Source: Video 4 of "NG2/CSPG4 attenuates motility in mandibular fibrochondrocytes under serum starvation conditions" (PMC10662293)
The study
The authors culture fibrochondrocytes from the mandibular condylar cartilage (jaw joint) of mice and test what NG2/CSPG4, a transmembrane proteoglycan that binds type VI collagen, does in cell migration, with serum and under serum starvation (used as a cell stress model).

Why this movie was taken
It is one of four representative movies comparing control and NG2/CSPG4 knockout primary cells, each with and without serum. This one is listed as knockout cells in serum-free medium. Cells were grown in a culture insert, which was removed to leave a cell-free gap. Single panel, phase contrast, no fluorescent marker. Images were taken every 15 min for 24 h; the file has 101 frames. No clock or scale bar is visible. The methods describe mitomycin C pretreatment to suppress proliferation, but this movie is cited with the experiment apparently done without it; this is unsure.

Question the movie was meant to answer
How do knockout cells behave around the cell-free gap over 24 h without serum?

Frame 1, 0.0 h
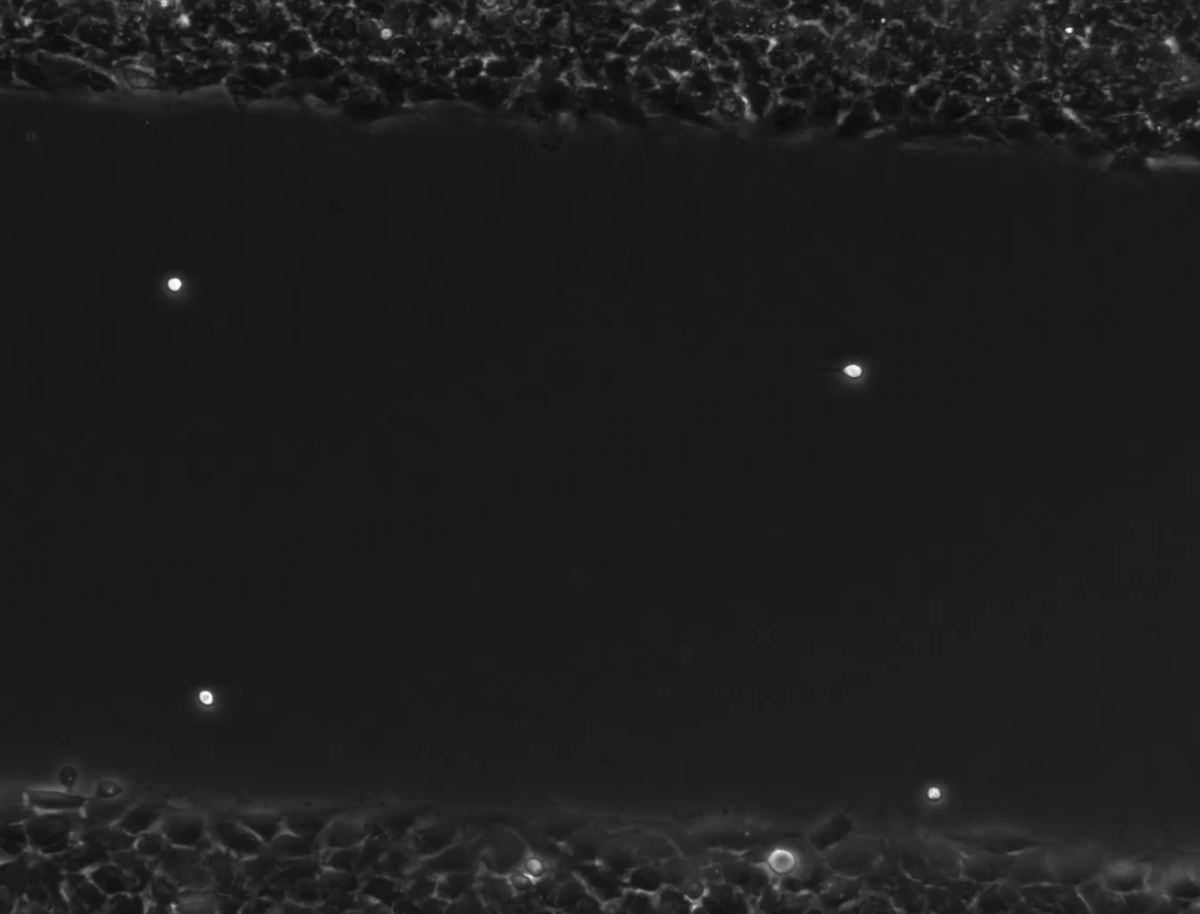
Two confluent sheets of fibrochondrocytes from the mouse jaw-joint condyle, listed as lacking NG2/CSPG4, face each other across a strip that the culture insert kept free of cells. In the condyle these cells make and maintain a fibrous cartilage matrix. In culture they crawl on flat substrate: actin pushes a lamellipodium forward, integrin adhesions grip, and myosin pulls the rear along. A newly freed edge usually starts this, because cells there lose neighbours on one side and contact inhibition relaxes. NG2 spans the membrane, binds type VI collagen outside and, in other cell types, feeds into integrin and Rho-family signalling, so losing it could change adhesion, protrusion or directional persistence. Serum withdrawal removes growth factors and adhesion proteins, testing whether the cells can still move under stress.

At the start the sheets are still at rest. Cells are packed into a polygonal mosaic with phase-bright borders, and both margins are nearly straight, as the insert wall left them, with only low, flattened edge cells and no long protrusions. The gap is empty apart from four small, rounded, refractile bodies, probably loosely attached or dying cells. A few more sit on the sheets. Phase contrast alone cannot confirm genotype or viability.

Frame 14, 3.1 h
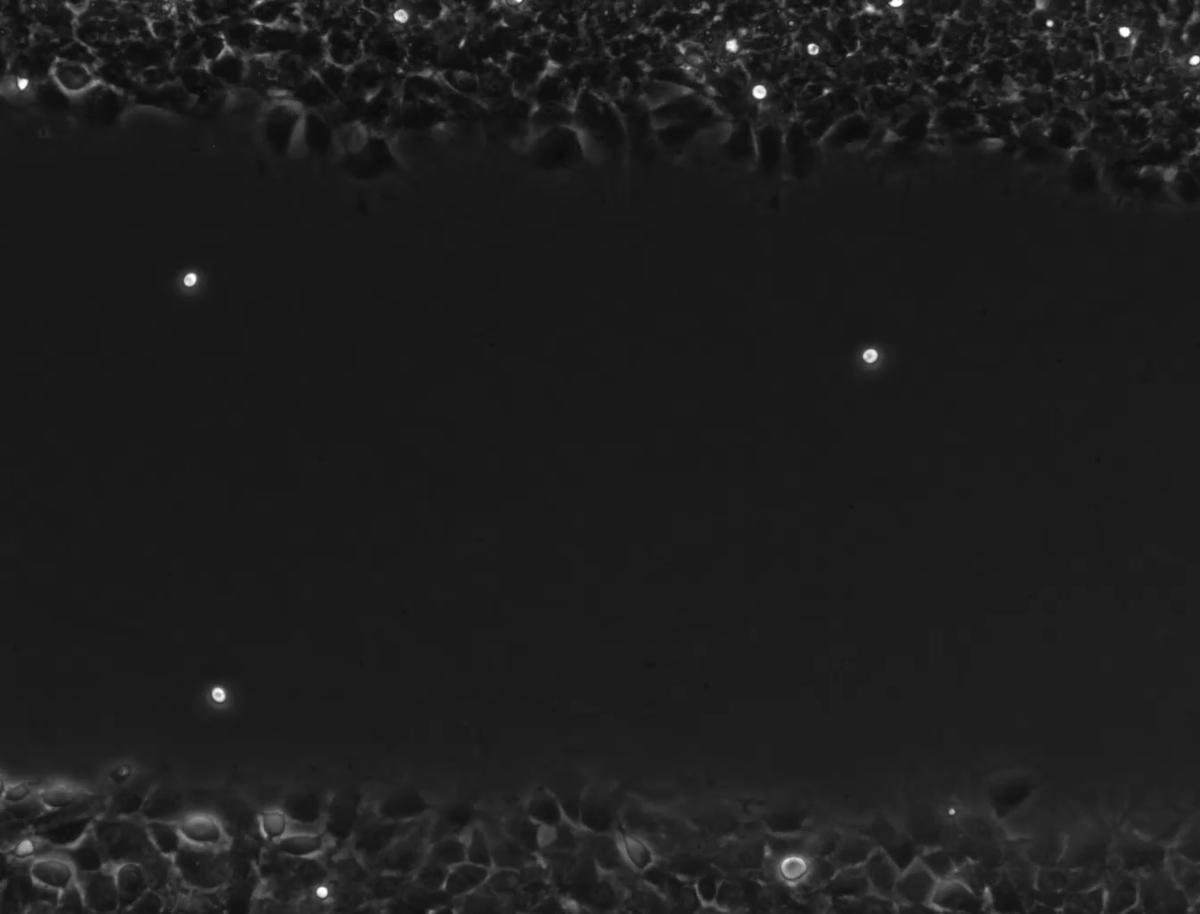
The knockout cells have left rest and started to move into the gap without serum, so neither NG2/CSPG4 nor serum is strictly needed to start the response. Both margins stay nearly straight for the first half hour. From about 1 h the upper edge turns scalloped, and by 2–3 h individual edge cells bulge forward, several lengthening toward the gap. The lower edge loosens too, and one cell stands out ahead of its neighbours. Edge cells are probably spreading thin lamellae and gripping the substrate, though simple relaxation of a crowded sheet could contribute. Each front advances less than a cell diameter, the sheets stay cohesive and no cell has broken away.

The cells are also already dividing. In the lower sheet one cell rounds by 1.7 h and another by 1.9 h; each becomes two small bodies in the next frame and then flattens, which fits mitosis. In the upper sheet a cell rounds by 2.4 h and is lobed by 2.6 h, probably also dividing. Other small refractile bodies gather on the upper sheet and do not split, so some may be dying. The bodies out in the gap shift with the whole field, which is drift rather than crawling.

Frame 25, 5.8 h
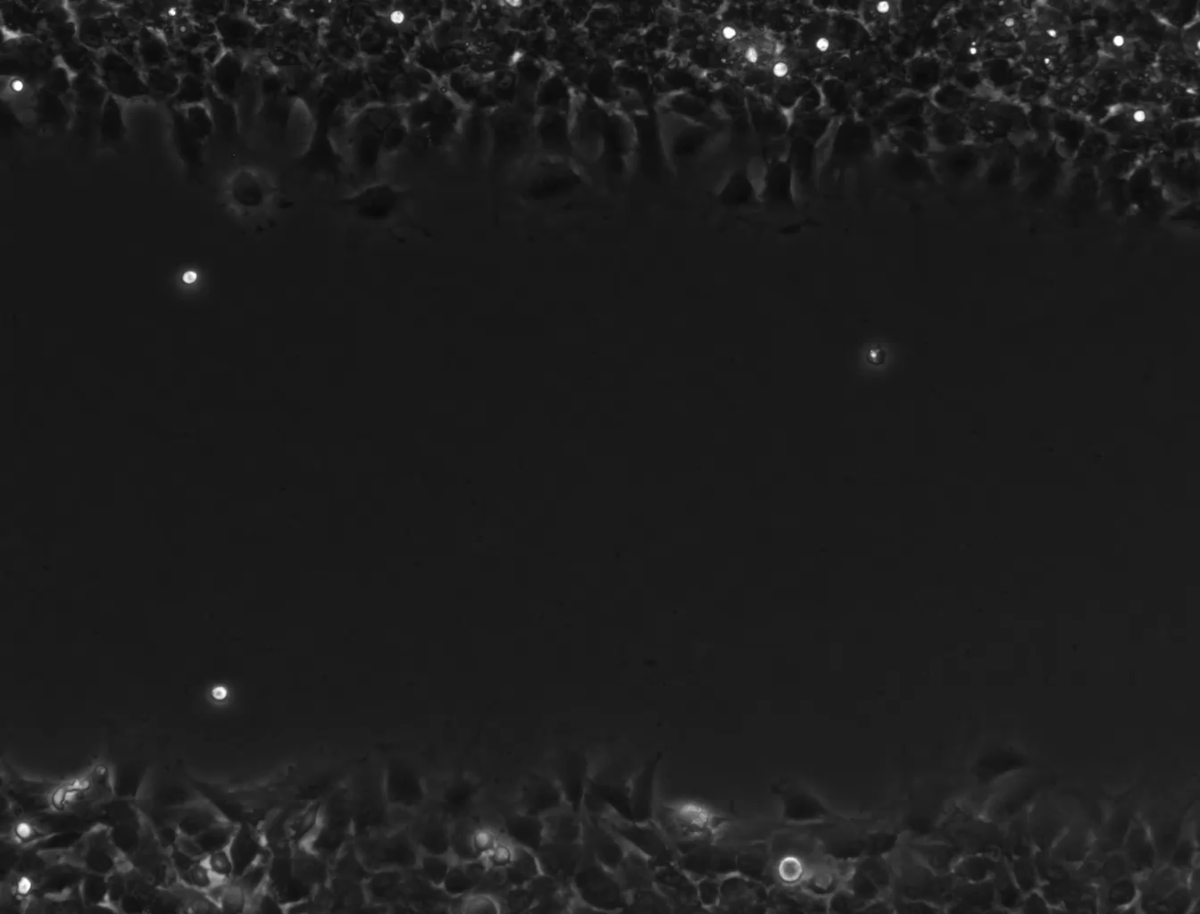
The knockout cells have moved from loosening to directed crawling, with the upper sheet ahead. Its edge cells stretch at right angles to the margin, and a few lead cells move one to two cell diameters into the gap. One spreads a skirt of lamella almost all around its body, yet still moves steadily away from the sheet; by 5.8 h the skirt has drawn into radial strands around a smaller body, so it may be starting to round. The lower margin advances less, sending out pointed processes while its earlier lead cell gains only a little ground. Gaps opening between the stretched cells suggest that they pull on, and partly loosen from, their followers.

Division and death run side by side in the lower sheet. Of three neighbours round by 3.4–3.6 h, one has split by 3.6 h and another by 3.8 h, and both flatten, while the third sheds blebs from 3.8 h and shrinks to a bright remnant, which favours apoptosis. Further pairs appear at 4.6, 5.3 and 5.8 h. One more cell rounds by 4.3 h, stays a ball for over an hour and then fragments without daughters, probably also dying. One body in the gap loses its refractility from 4.8 h, probably through membrane failure.

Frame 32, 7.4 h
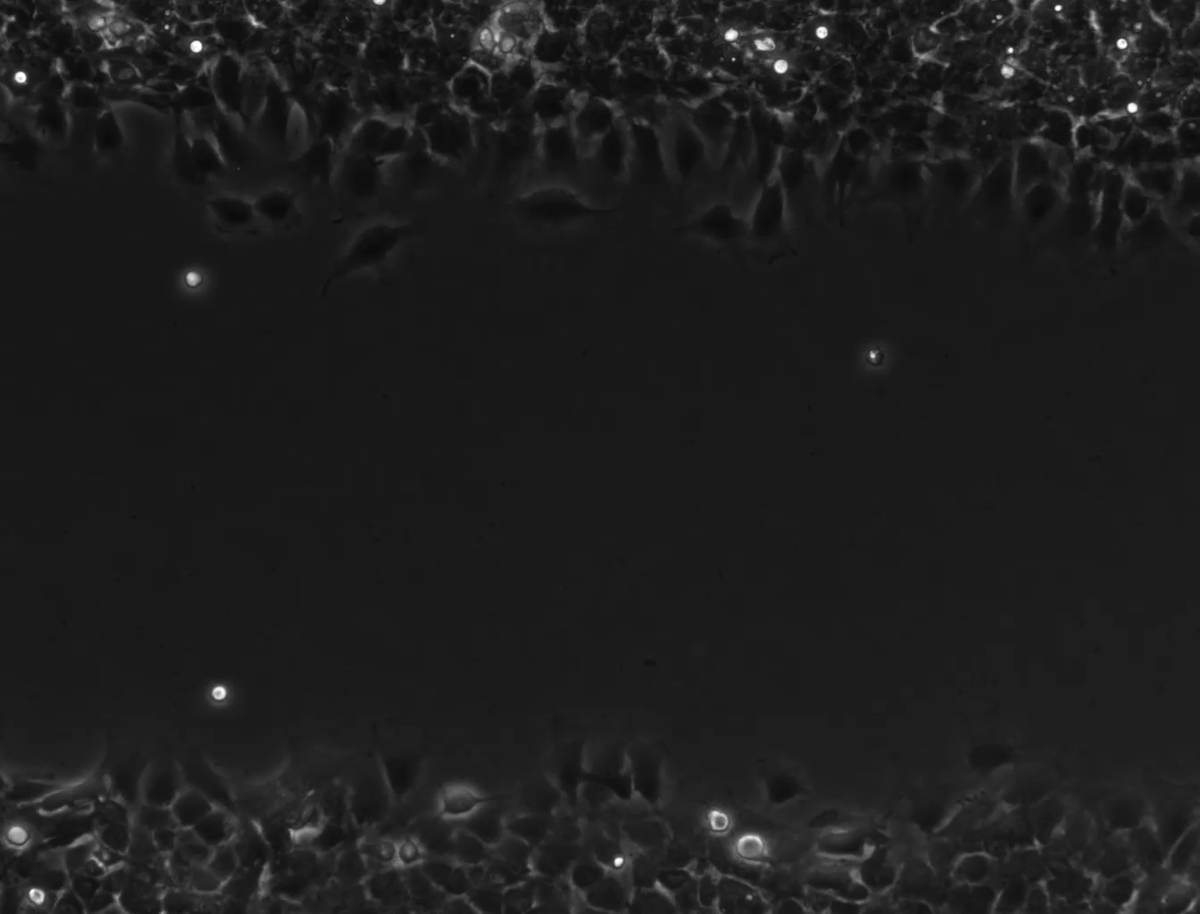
A knockout cell at the very front divides without serum. The upper-sheet lead cell with the lamellar skirt rounds up by 6.0 h, is a tight refractile pair at 6.2 h, and by 6.7 h has become two flattened, similar-sized daughters side by side. The spindle probably lay parallel to the margin. The radial strands around it just before were probably retraction fibres left gripping the substrate as the cell rounded. Division at the edge itself adds cells exactly where the gap is being filled, although one division cannot show how much it contributes.

Migration continues unevenly. The next lead cell pulls clear of the sheet and by 7.4 h has lengthened obliquely into the gap, while another lies stretched along the margin. The lower front barely advances. There, a cell rounded since 5.8–6.0 h shrinks without producing daughters, which favours death, whereas a cell deeper in rounds by 7.2 h and is paired at 7.4 h, fitting division. In the upper sheet a rounded cell of 7.2 h is also a pair at 7.4 h, so at least some of the bubbly bodies there are dividing rather than dying.

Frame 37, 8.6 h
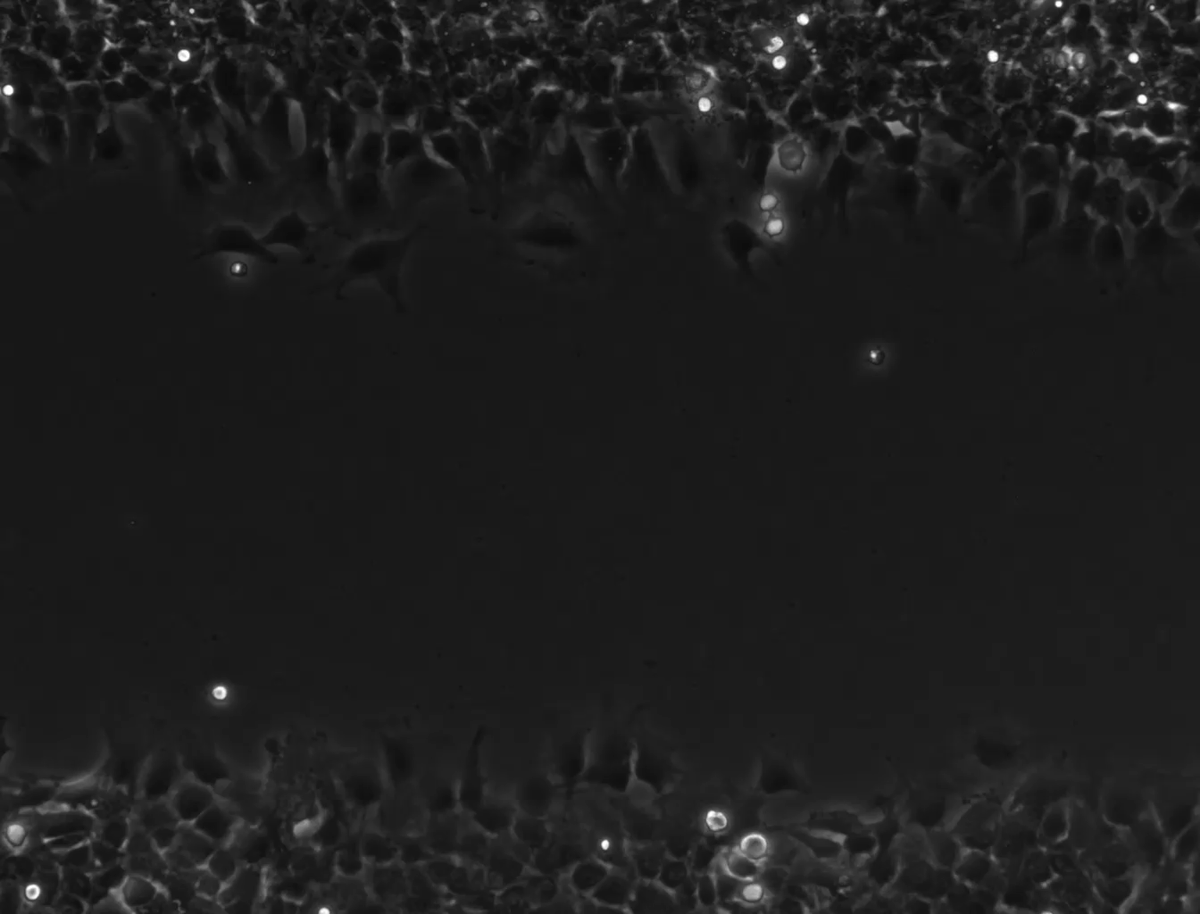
Knockout cells are now dividing in several places without serum. At the upper front, the long cell beside a lead cell stays stretched to 7.9 h, then rounds up by 8.2 h, becomes a tight ball at 8.4 h and is two equal refractile bodies at 8.6 h, one nearer the gap, so its spindle probably lay across the margin. The cell just behind it has begun to round. Two lower-sheet cells also split, paired at 7.7 and 7.9 h, then flattening back. These quick rounding-and-splitting sequences fit mitosis and suggest that proliferation is not effectively blocked, so gap filling cannot be credited to migration alone. Other rounded lower-sheet cells stay refractile without splitting, suggesting stalling or death.

Crawling stays slow. The daughters from the first division at the front move forward by less than a cell diameter. The oblique lead cell grows several processes but gains little ground, suggesting competing protrusions; NG2 loss could contribute, but this needs the control.

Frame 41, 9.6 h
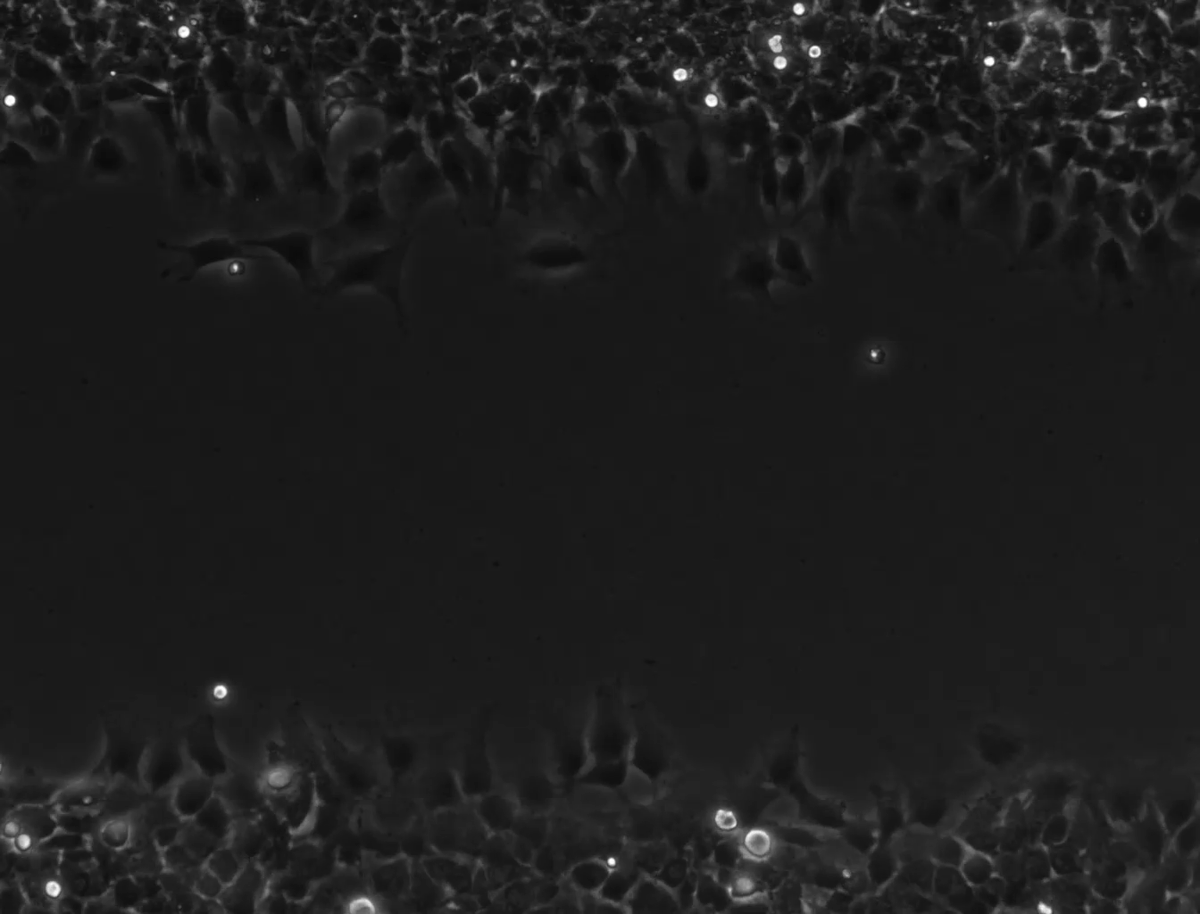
The knockout cells turn mitotic products back into crawlers quickly, even without serum. The refractile pair at the upper front has flattened by 8.9 h, and by 9.6 h the daughter nearer the gap lies beside the lead cell, so division has helped populate the leading edge. The rounded cell behind it also spreads again by 8.9 h, probably as two daughters, although I see no clear refractile pair. Another upper-sheet cell, just behind the margin, rounds from 8.9 h, splits by 9.4 h and is flattening at 9.6 h.

Crawling remains slow. The detached lens-shaped cell gains less than a cell diameter, keeping its long axis parallel to the margin, while one earlier daughter sends a branched process along the margin. Lower edge cells now extend narrow points into the gap, so that sheet is activating later.

Two lower-sheet cells newly round up, fate unknown, while two others stay refractile without splitting for the whole hour, favouring arrest or death.

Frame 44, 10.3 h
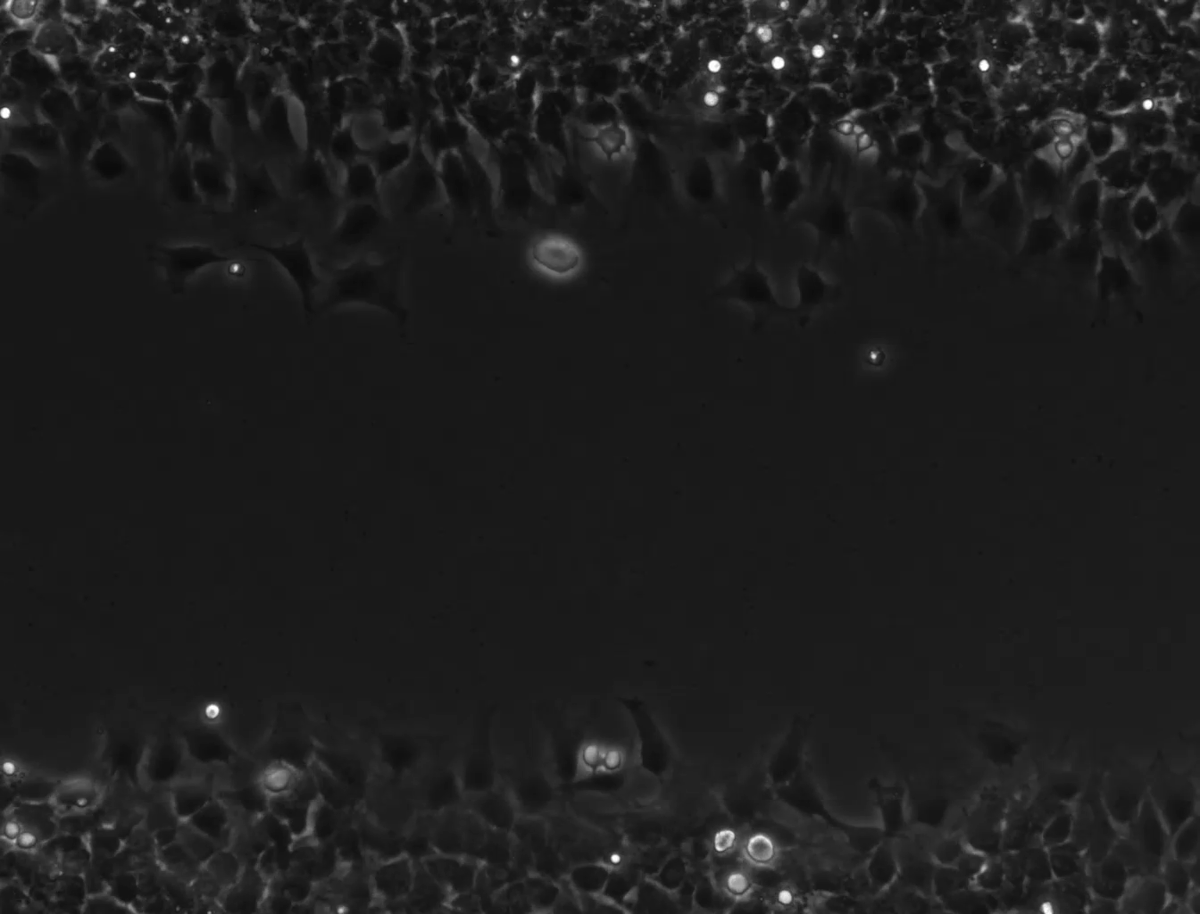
Division is now interrupting crawling at both fronts of the serum-starved knockout cells. At the lower front, a cell stretched into the gap at 9.6 h pulls in its long process and is round by 9.8 h. It stays round at 10.1 h and is two equal refractile bodies by 10.3 h, side by side along the margin. This fits adhesion loosening and cortical rounding before cytokinesis, and costs the cell its forward reach for now. In the upper half, the detached lens-shaped cell stays elongated to 10.1 h, then rounds by 10.3 h with a refractile rim. It is probably entering mitosis, though it has not split and detachment or death remains possible.

Behind the upper margin, three cells become rounded or lobed by 10.3 h, and two of them look paired, so they are probably dividing. Among the lead cells, two neighbours separate, leaving a concave edge between them. The upper front as a whole still creeps forward, by less than half a cell diameter. Two long-refractile lower-sheet cells still do not split, again favouring arrest or death.

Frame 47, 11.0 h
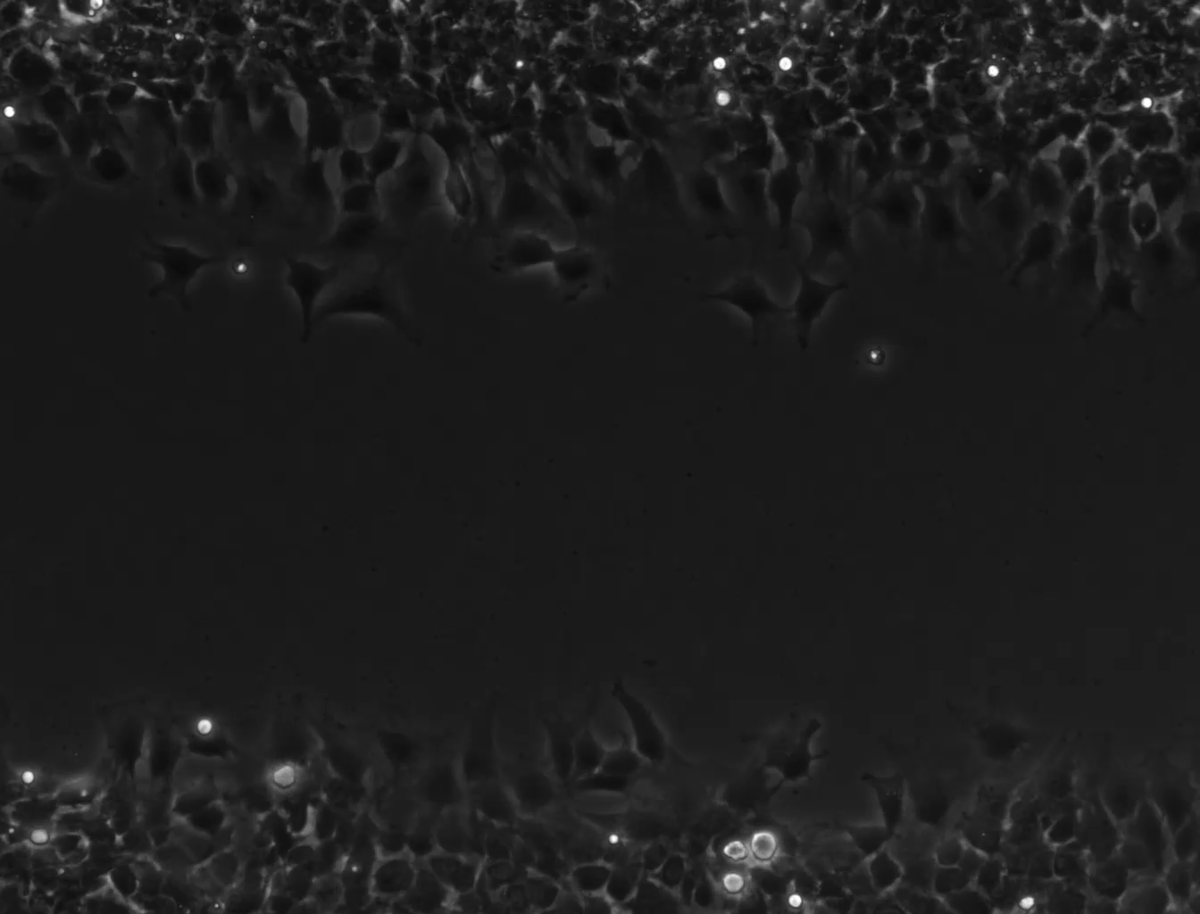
The serum-starved knockout cells are completing mitosis and re-spreading quickly, so the machinery for division and adhesion still works in cells that enter it. The detached lens-shaped cell in the gap, round since 10.3 h, tightens at 10.6 h, is two equal refractile bodies by 10.8 h and has flattened by 11.0 h: about 0.7 h from rounding to spread daughters, of which re-spreading takes about a quarter of an hour. This settles the 10.3 h doubt in favour of mitosis. Its daughters still meet at a narrow junction, possibly a midbody not yet cut. The lower-front pair has also flattened by 10.6 h, and a cell deep in the upper sheet rounds and then pairs by 10.8 h. The three lobed upper-sheet cells spread by 10.6 h, which argues against death.

Lead cells are mostly repolarizing: two upper-front cells extend processes into the gap, probably new protrusions gripping ahead of the body. Bodies advance only slightly, and the gap stays wide open. Several lower-sheet cells remain refractile without splitting.

